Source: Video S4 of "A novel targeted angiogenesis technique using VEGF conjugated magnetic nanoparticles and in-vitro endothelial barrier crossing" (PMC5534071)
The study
The author couples VEGF to magnetic nanoparticles of about 200 nm and places them at different positions around spheroids of HUVEC (human umbilical vein endothelial cells) in a microfluidic chip, to test what they do to the cells. From top to bottom the culture has a nutrient layer, a collagen hydrogel, the HUVEC spheroids and a second collagen hydrogel.

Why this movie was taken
It is the control, with no nanoparticles in either hydrogel. The companion movies have them in the lower, the upper or both layers. The frames show one 3D rendering of a confocal z-stack in a wireframe box, in grey; the paper describes fluorescent and bright-field imaging but does not say which channel is shown here. Printed box size: 408.60 x 409.41 x 200.00 µm (z calibration 10 µm; axes at lower left). No clock is printed; the methods say pictures every 30 min for 5 h, but whether this file follows that exactly is unsure.

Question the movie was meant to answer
Without nanoparticles, does the spheroid change over time, and do any cells extend from it, in which direction and how far?

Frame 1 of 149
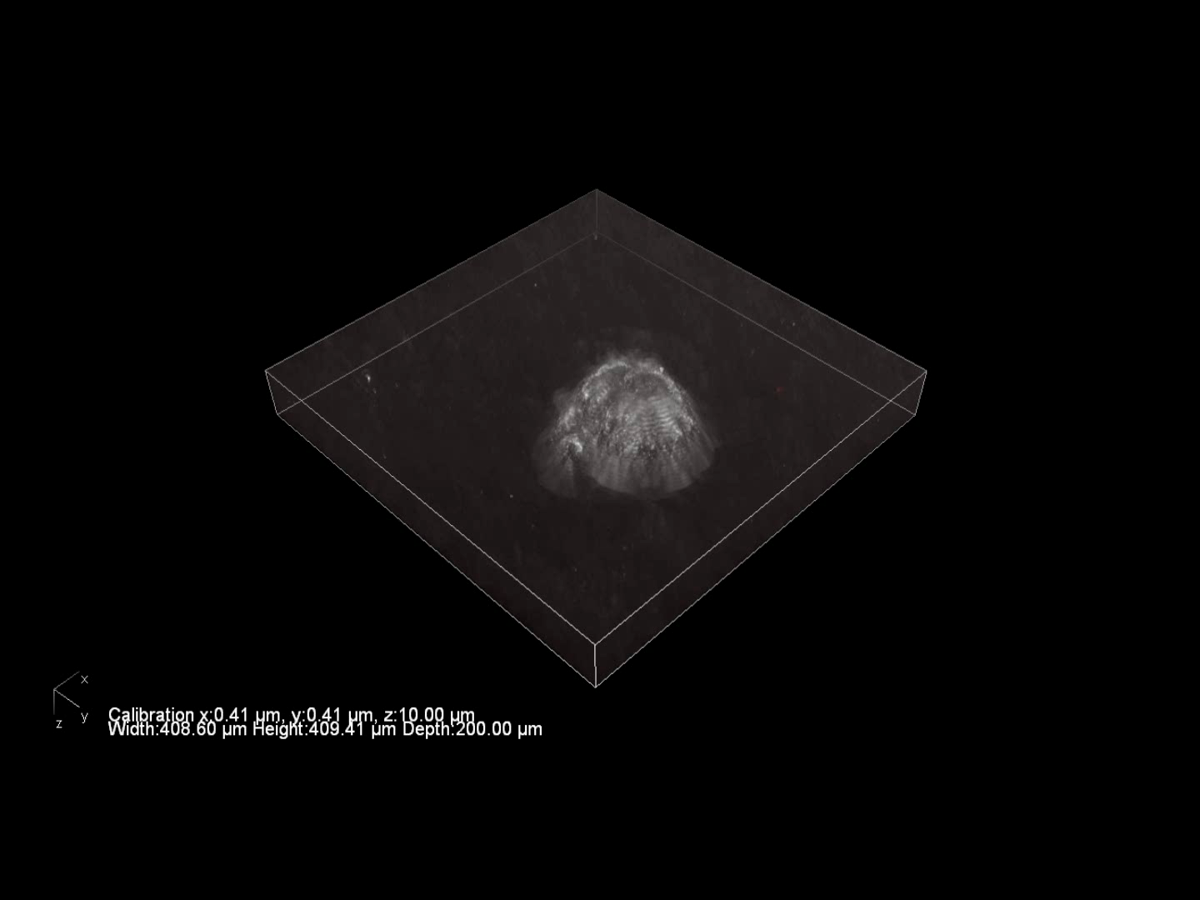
HUVECs in this spheroid are held together as one compact cell mass, probably by VE-cadherin junctions, between two collagen hydrogels, with nutrients diffusing in from the layer above. In other sprouting assays, VEGF binding to VEGFR2 turns some surface cells into tip cells: they loosen their junctions, extend filopodia, grip collagen through integrins and cut a path with matrix proteases, while stalk cells follow. A local VEGF source can bias the direction of that invasion. Here neither gel carries VEGF-coupled nanoparticles, so the control tests what the cells do without that added, positioned cue; whether the medium supplies any growth factor is not stated.

At the start the cells form a single mound roughly 150 µm across, with a smaller lobe on one flank, perhaps a cell cluster that has not fully merged. The grainy, uneven surface fits many packed cells, but individual cells and junctions cannot be resolved, and the signal's unknown channel means brightness cannot be read as viability or VEGF response. No distinct sprout reaches into the surrounding collagen, which is nearly empty apart from a few specks, possibly stray cells or debris. The smooth, fanned skirt and regular banding are probably depth blur and coarse 10 µm sectioning, so I would not count them as cell extensions.

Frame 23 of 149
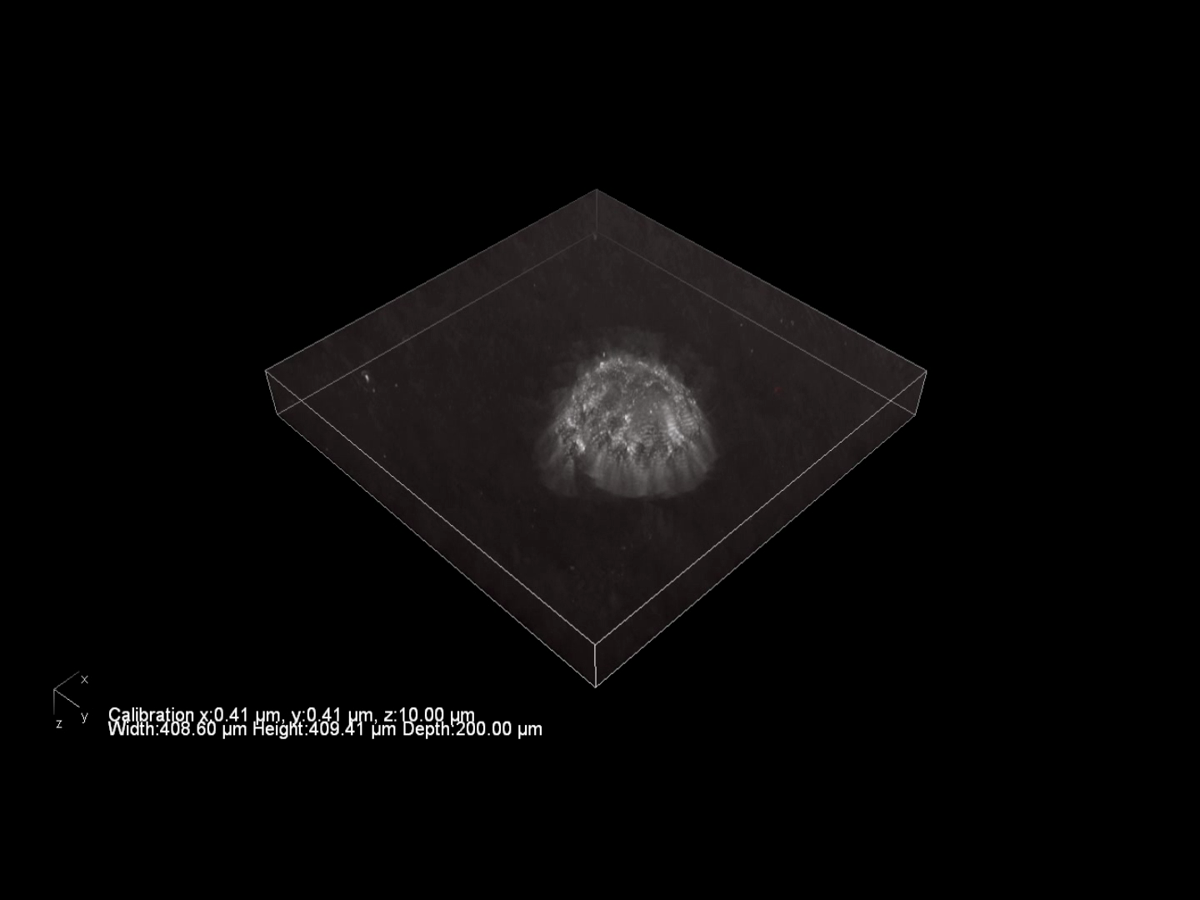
The HUVECs appear to be rearranging within the spheroid while the mass stays cohesive and does not invade. The outer footprint barely changes, but the surface is redrawn: the notched crown becomes a more even, slightly wider dome, the bright arc capping the side lobe shrinks to a compact patch, and the broad, striped patch on the opposite flank narrows to a band. Probably surface cells are shifting and changing shape as actomyosin pulls on cadherin junctions that can be remodelled without the cells separating, which in other spheroids tends to round and compact the aggregate. Most specks in the gel stay put to within a few µm, so a general shift in focus is unlikely to explain all of this, but the texture changes too much for me to trace individual cells.

The change comes as two steps, the first larger than the second, with the pattern held between them, so each time point is shown for several frames. One tiny bright point now stands at the crown, possibly a rounded cell or debris; it is not a sprout. One or two specks in the gel fade, as loose material would; none behaves like an invading cell.

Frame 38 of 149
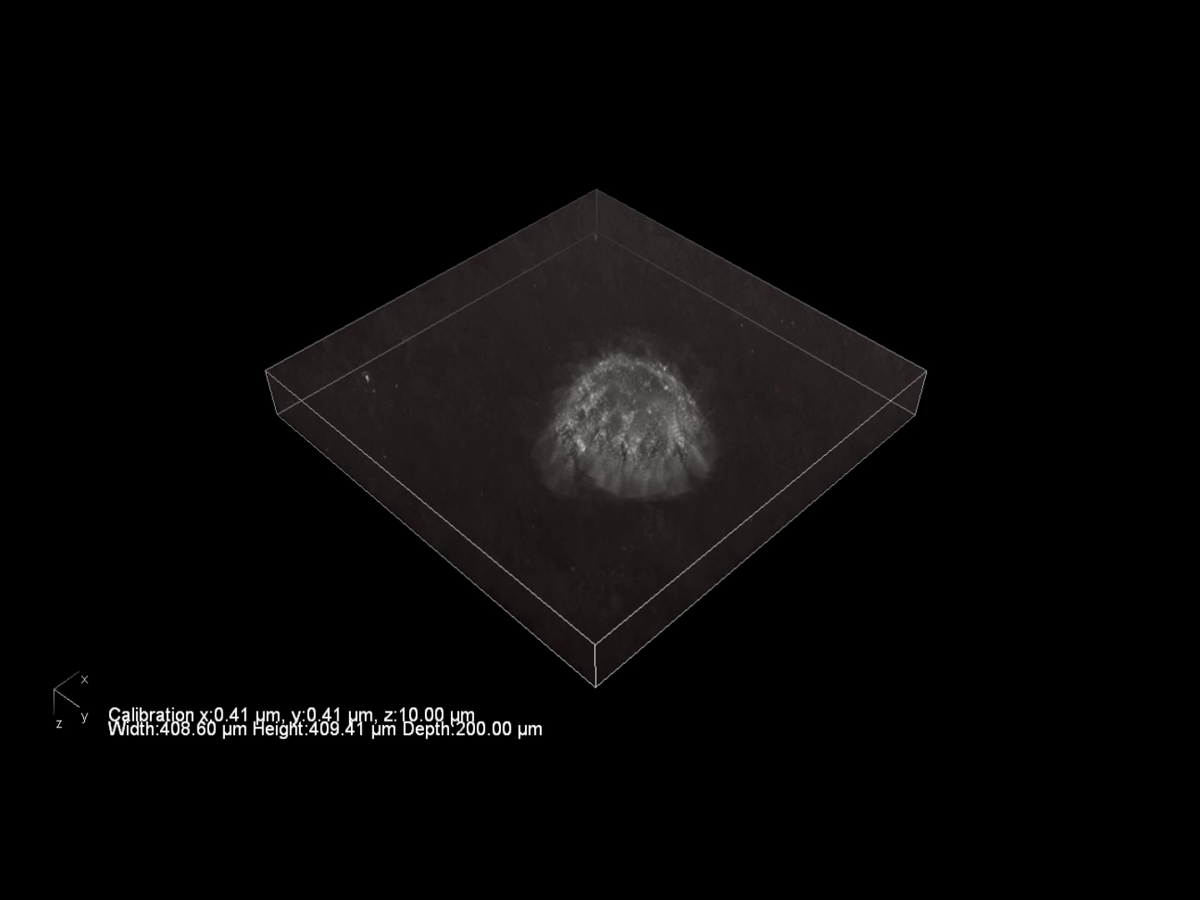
The HUVECs keep remodelling the spheroid's surface without leaving it: the outline and footprint hold, while the fine texture is redrawn. The strong bright band on the flank opposite the side lobe fades, the middle of the dome dims, and darker clefts now cut into the lower margin, the clearest of them setting off a second small lobe there. Probably cells along the margin are rounding up or pulling on their neighbours, so that shallow grooves open between groups still joined by junctions. The spheroid as a whole looks softer, but the specks in the gel stay about as sharp and in the same place, so a general loss of focus is not the likeliest reason. The clefts continue into the blurred skirt as shadows, so their depth cannot be judged.

The bright patch on the original side lobe stays in place, so the mass is not rotating as a whole. The point at the crown is gone and a few others appear along the far shoulder, which suggests transient surface features or loose debris rather than a growing tip. Very faint streaks beside that shoulder are too weak to call filopodia, and no sprout enters the collagen.

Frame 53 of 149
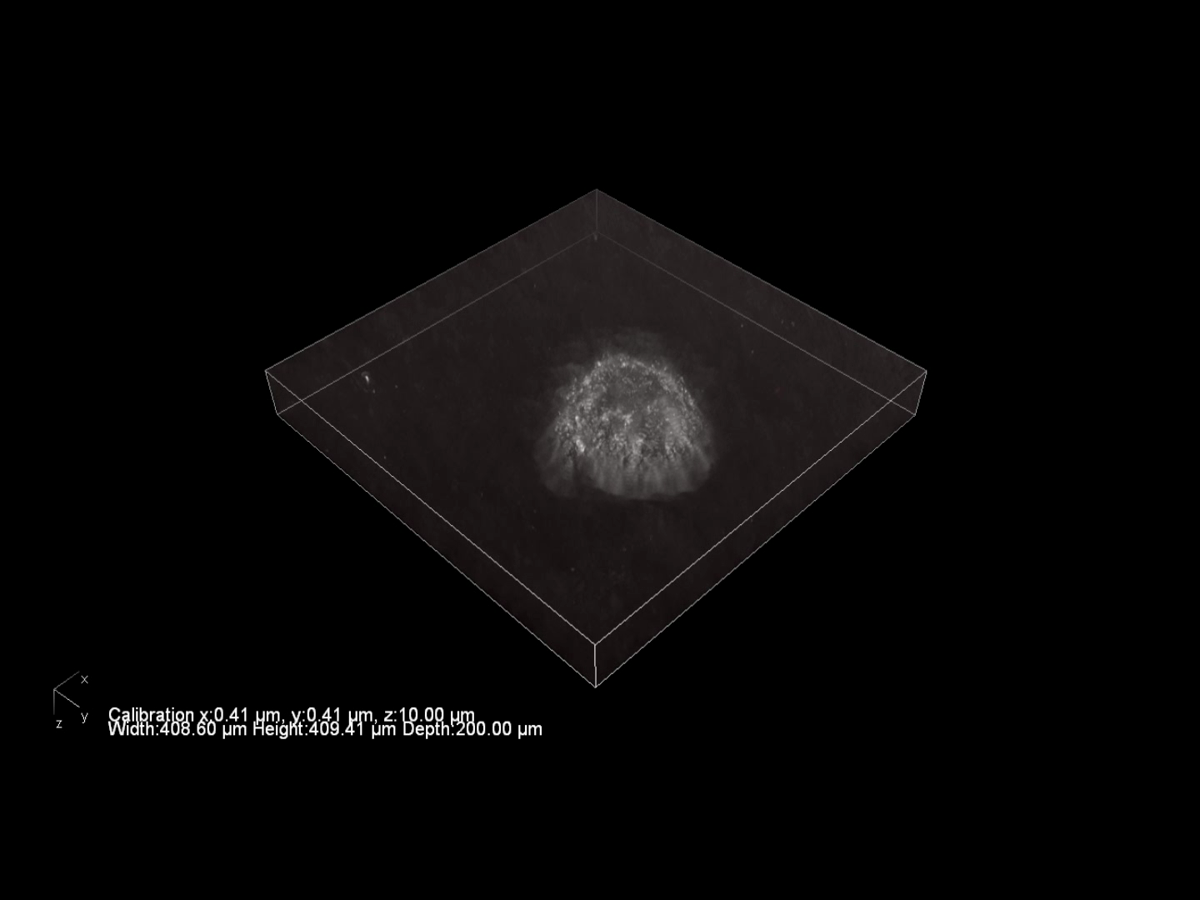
The HUVECs stay together as one mass and again redraw its surface without invading. The clefts along the lower margin have largely filled in, and the second small lobe has merged back into the outline. That weakens my earlier reading of grooves opening between cell groups: they were probably brief, reversible gaps, or shadows cast by material above. The groove beside the original side lobe and the bright patch there persist, so that boundary is probably a real feature of how the cells are packed.

The dome is a little wider near its crown, and the surface looks more finely grained along the crown and both shoulders. Surface cells may be rounding or ruffling as their cortical actin turns over. The specks in the gel are no sharper, so better focus alone is a weaker explanation, but grain this small need not be whole cells.

The faint haze outside the shoulder above the side lobe has brightened. It has no defined tip or stalk and the far limit of the haze has not advanced, so it is more likely depth blur than spreading cells, although thin protrusions cannot be excluded. The faint streaks at the opposite shoulder have not grown into a sprout.

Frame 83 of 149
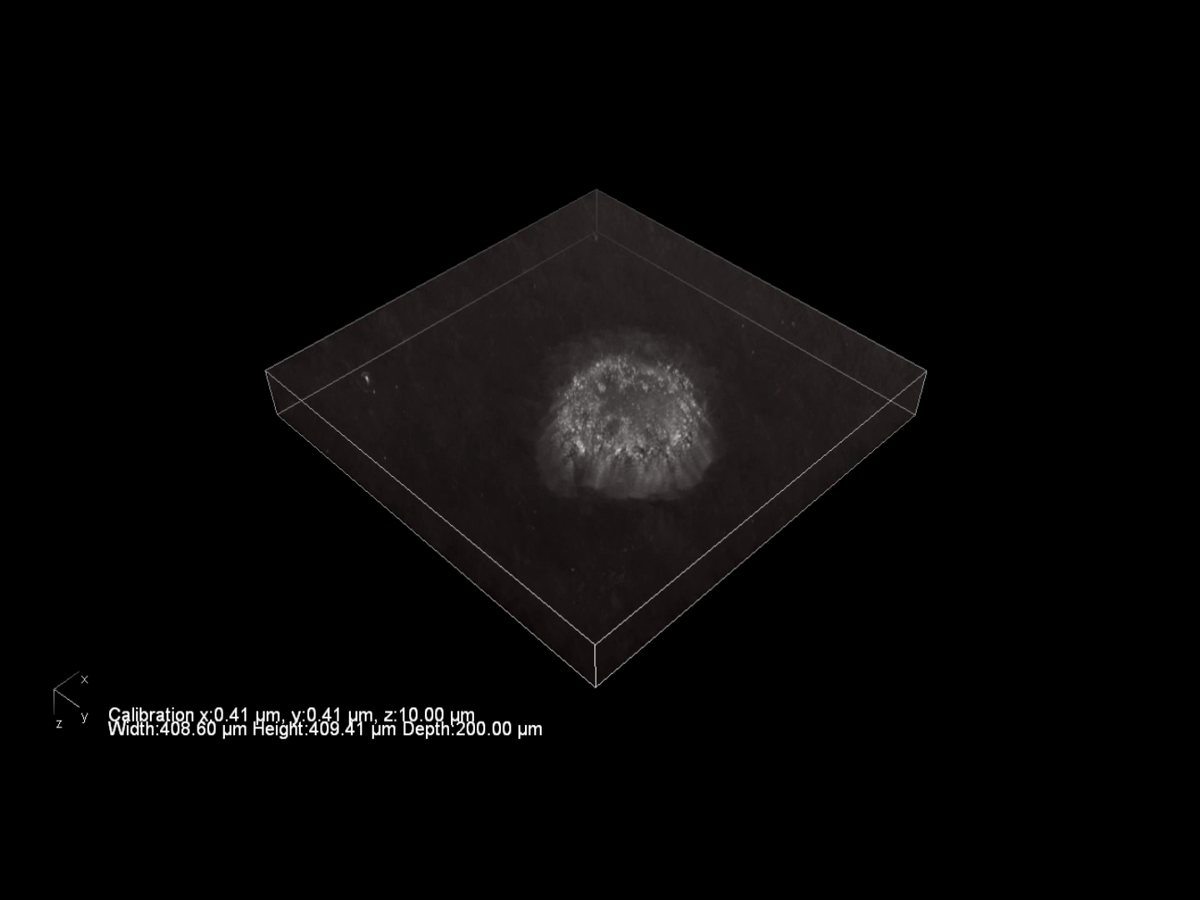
The spheroid's upper part goes on broadening, more slowly than before, so that the HUVECs now form a wide, flatter-topped mass with a dim centre ringed by grainy material. The region near the crown, roughly 92 µm wide at the last note, is now about 99 µm, while the base stays near 160 µm; this looks like redistribution within the mass rather than spreading over the collagen. Probably crown cells are sliding outward as junctions and cortical actomyosin remodel. A drift in focus is a poor explanation, because specks in the surrounding gel have shifted by less than one 10 µm section. The centre was already dim and does not darken much further here; it need not be a cavity or dying core, since dense tissue scatters light.

The bright patch on the side lobe keeps its place, which argues against whole-body rotation. The haze brightens until it arches around the whole far side, but its outer limit does not advance, which strengthens the depth-blur reading. Short, fuzzy spikes now fringe the far rim, most clearly on the shoulder away from the side lobe, but none resolves into a sprout entering the collagen.

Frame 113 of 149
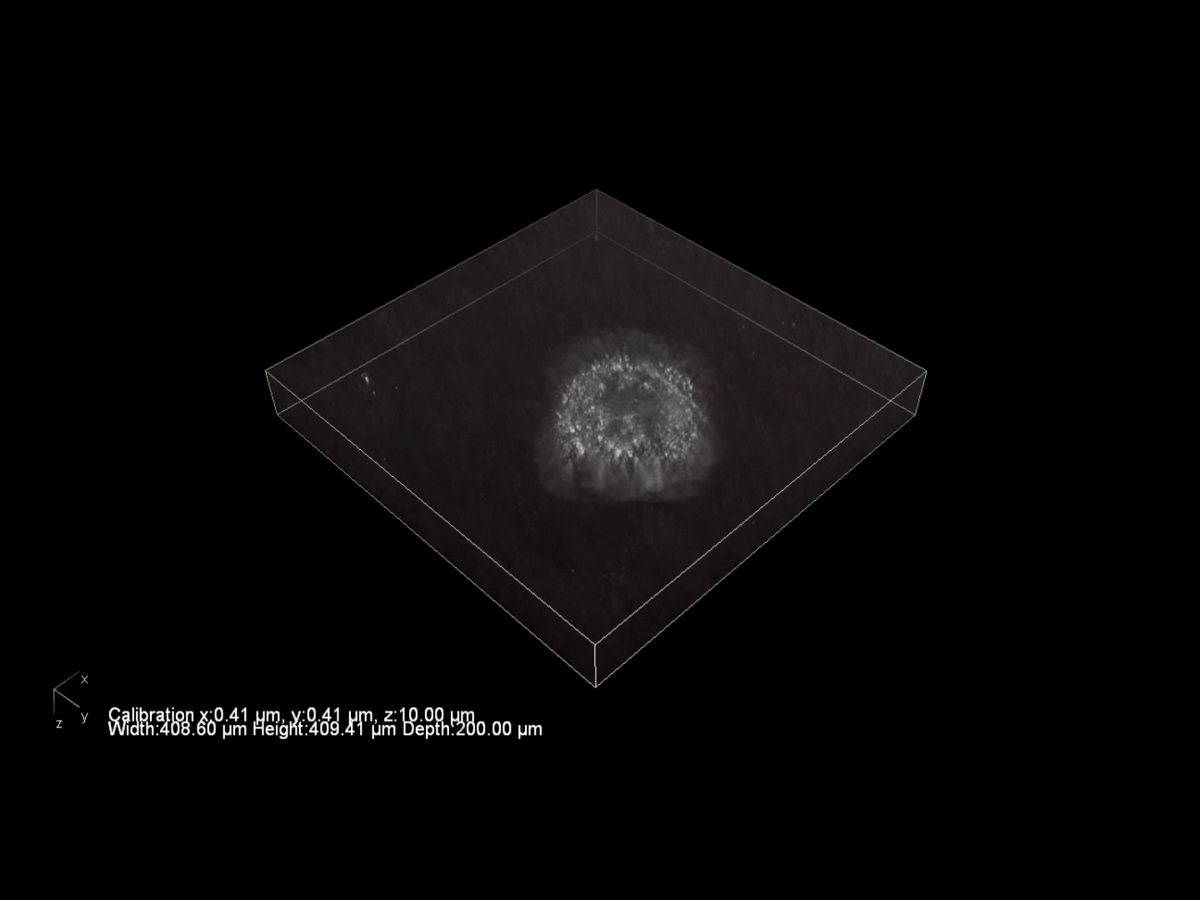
The HUVECs still hold together as one mass, and their grainy material now forms a nearly closed ring around a dim, patchy centre. The broadening near the crown has all but stopped, and the base stays the same size, so the cells are not spreading into the collagen. Surface cells may still be rounding and shifting against their neighbours. The haze beyond the far rim now mirrors the skirt below, as expected for blur on either side of a dense mass. The spheroid is not simply sinking or drifting out of focus: the side lobe's bright patch and the specks in the gel keep their positions relative to each other, and the depth shift fitted to the specks is less than one section. That leaves outward movement or relaxation of crown cells as the better guess, though a change in how the tissue scatters light could also dim the middle.

The bright patch on the side lobe and the groove beside it persist, so cell packing there seems stable. Short spikes at the far rim peak midway through the interval, when the longest, near the crown, reaches about 20 µm, and then partly recede; fine straight streaks fan from both flanks at the same time. They could be brief protrusions or blur streaks, but none lengthens into a sprout.

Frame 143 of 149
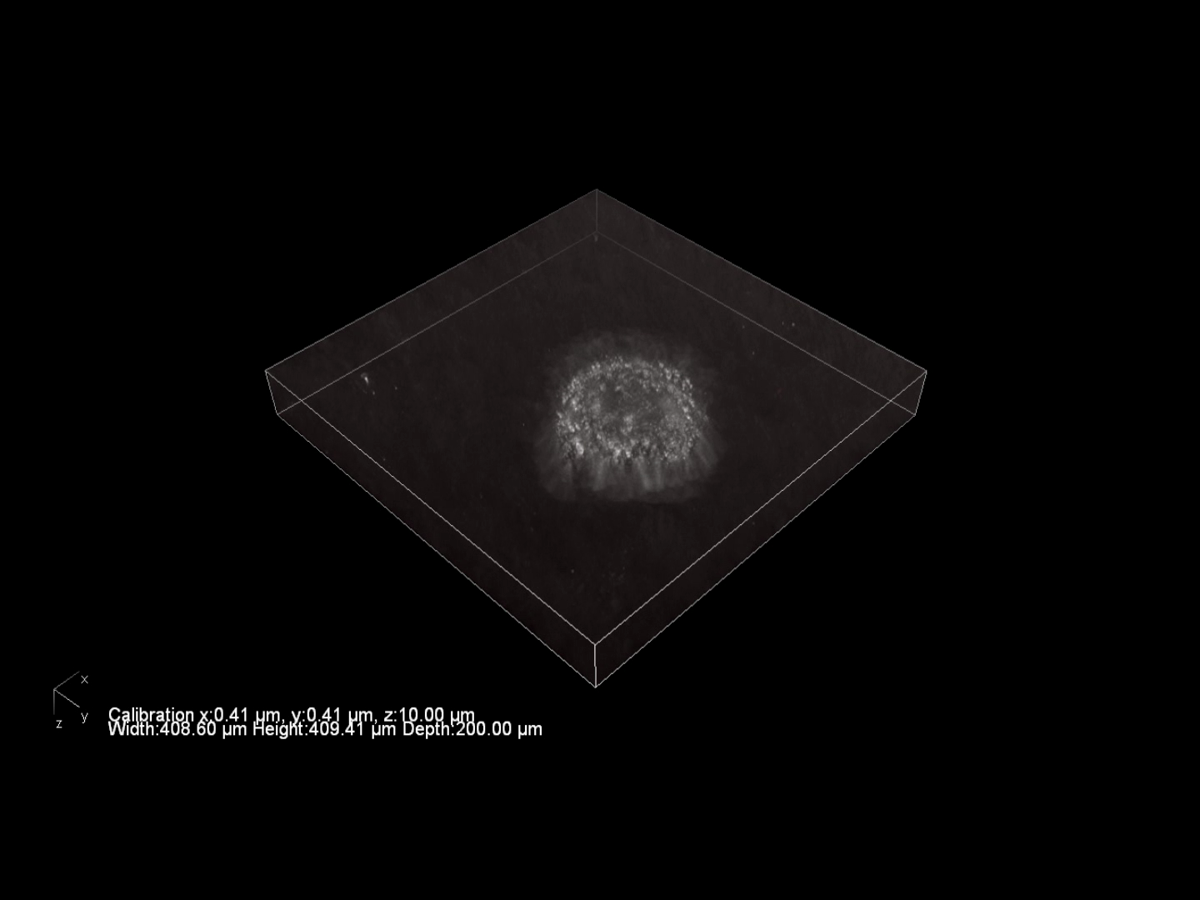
The HUVECs end the control nearly as they began in extent: one cohesive mass, with cells still shifting locally but none invading the collagen. The remodelling is quieting down, because the surface pattern now changes less from one time point to the next than at any earlier stage, as if cell packing were settling. The short spikes on the far rim shrink back, leaving a smoother, more even edge, so they did not become sprouts. They may have been brief protrusions that found no lasting hold, or blur. The dim centre gains a little fine, patchy texture, which again argues against an empty cavity, though it says nothing about whether those cells are healthy.

The side lobe's bright patch stays put and the base does not widen. A few faint grains sit just outside the opposite shoulder, too small and unconnected to call a sprout.

Without a positioned VEGF source, then, this spheroid remodels its surface but sends out no resolvable extension in any direction, probably because junctional cohesion outweighs any drive to invade. Thin filopodia could still escape this resolution, and slow sprouting could need longer; in another collagen assay, sprouting of HUVEC spheroids was assessed 24 h after VEGF was added (PMC2739223).

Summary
HUVECs in this control stay together as one cohesive mass, about 160 µm across at the base, between two collagen gels. VE-cadherin junctions and actomyosin tension probably hold them. In other assays, sprouting requires VEGF-activated tip cells to loosen junctions and digest collagen; here neither gel carries nanoparticles. At frame 1 the cells form a notched, peaked mound with a side lobe. By frame 23 the crown is a more even dome; at frame 38 clefts mark the lower margin, and by frame 53 these have largely filled in. The part near the crown broadens from the start, from about 76 µm at frame 1 to 92 µm at frame 53 and 99 µm at frame 83, then stops, and by frame 113 grainy material nearly rings a dim centre. Spikes on the far rim peak near frame 98 and have receded by frame 143. The base barely widens, and the surface pattern changes least at the end. Specks in the gel move only a few µm, less than one 10 µm section in depth, so I read this as local cell rearrangement rather than drift. The file holds eleven images, changing every 15 frames, which matches pictures every 30 min for 5 h, although no clock confirms it.

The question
The spheroid does change: its surface pattern is redrawn and its peaked dome becomes a flatter, ringed shape (compare frames 1, 53 and 113). No resolvable cell extension enters the collagen in any direction, so there is no sprout length to measure. The far-rim spikes reach at most about 20 µm near frame 98 and recede by frame 143, and the haze and skirt look like depth blur, since their outer limits stay put. The movie answers partly: it clearly shows no large, lasting sprout, but thin filopodia could be missed, and so could extensions along the depth axis, which this view draws shortened almost fourfold. Spheroids in the companion movies with particles in the upper or in both layers do put out visible extensions over the same number of time points, so the time allowed was enough for that response. These are single spheroids shown from different angles, and showing that nanoparticles cause sprouting needs replicates.

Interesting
First, the dome-to-ring change (frames 1 to 113) could mean that crown cells move outward or that the top of the spheroid relaxes under the upper gel. Drift or settling of the whole spheroid is unlikely, because the side lobe and the gel specks move together. In the companion with particles in the lower layer, the sharp texture of both spheroids also shifts deeper, so a changing top need not be a response to particles. Confidence in the cause is low, because changing light scatter could mimic it. Finer z-steps and nuclear tracking, with and without the myosin inhibitor blebbistatin, would separate these.

Second, the side lobe keeps its bright patch from frame 1 to 143, and its groove persists. It may be an incompletely fused cluster with stable packing. I am fairly sure of the persistence, but unsure of the cause. Mixing two labelled HUVEC populations and imaging VE-cadherin would show whether a junctional boundary remains.

Third, the rim grows grainier while its spikes come and go. Surface cells might be rounding, blebbing under stress, or probing collagen without stable adhesion. Confidence is low, since optical streaks can look similar. LifeAct imaging with an apoptosis or viability dye would distinguish these; adding soluble VEGF would test whether probing protrusions then persist.

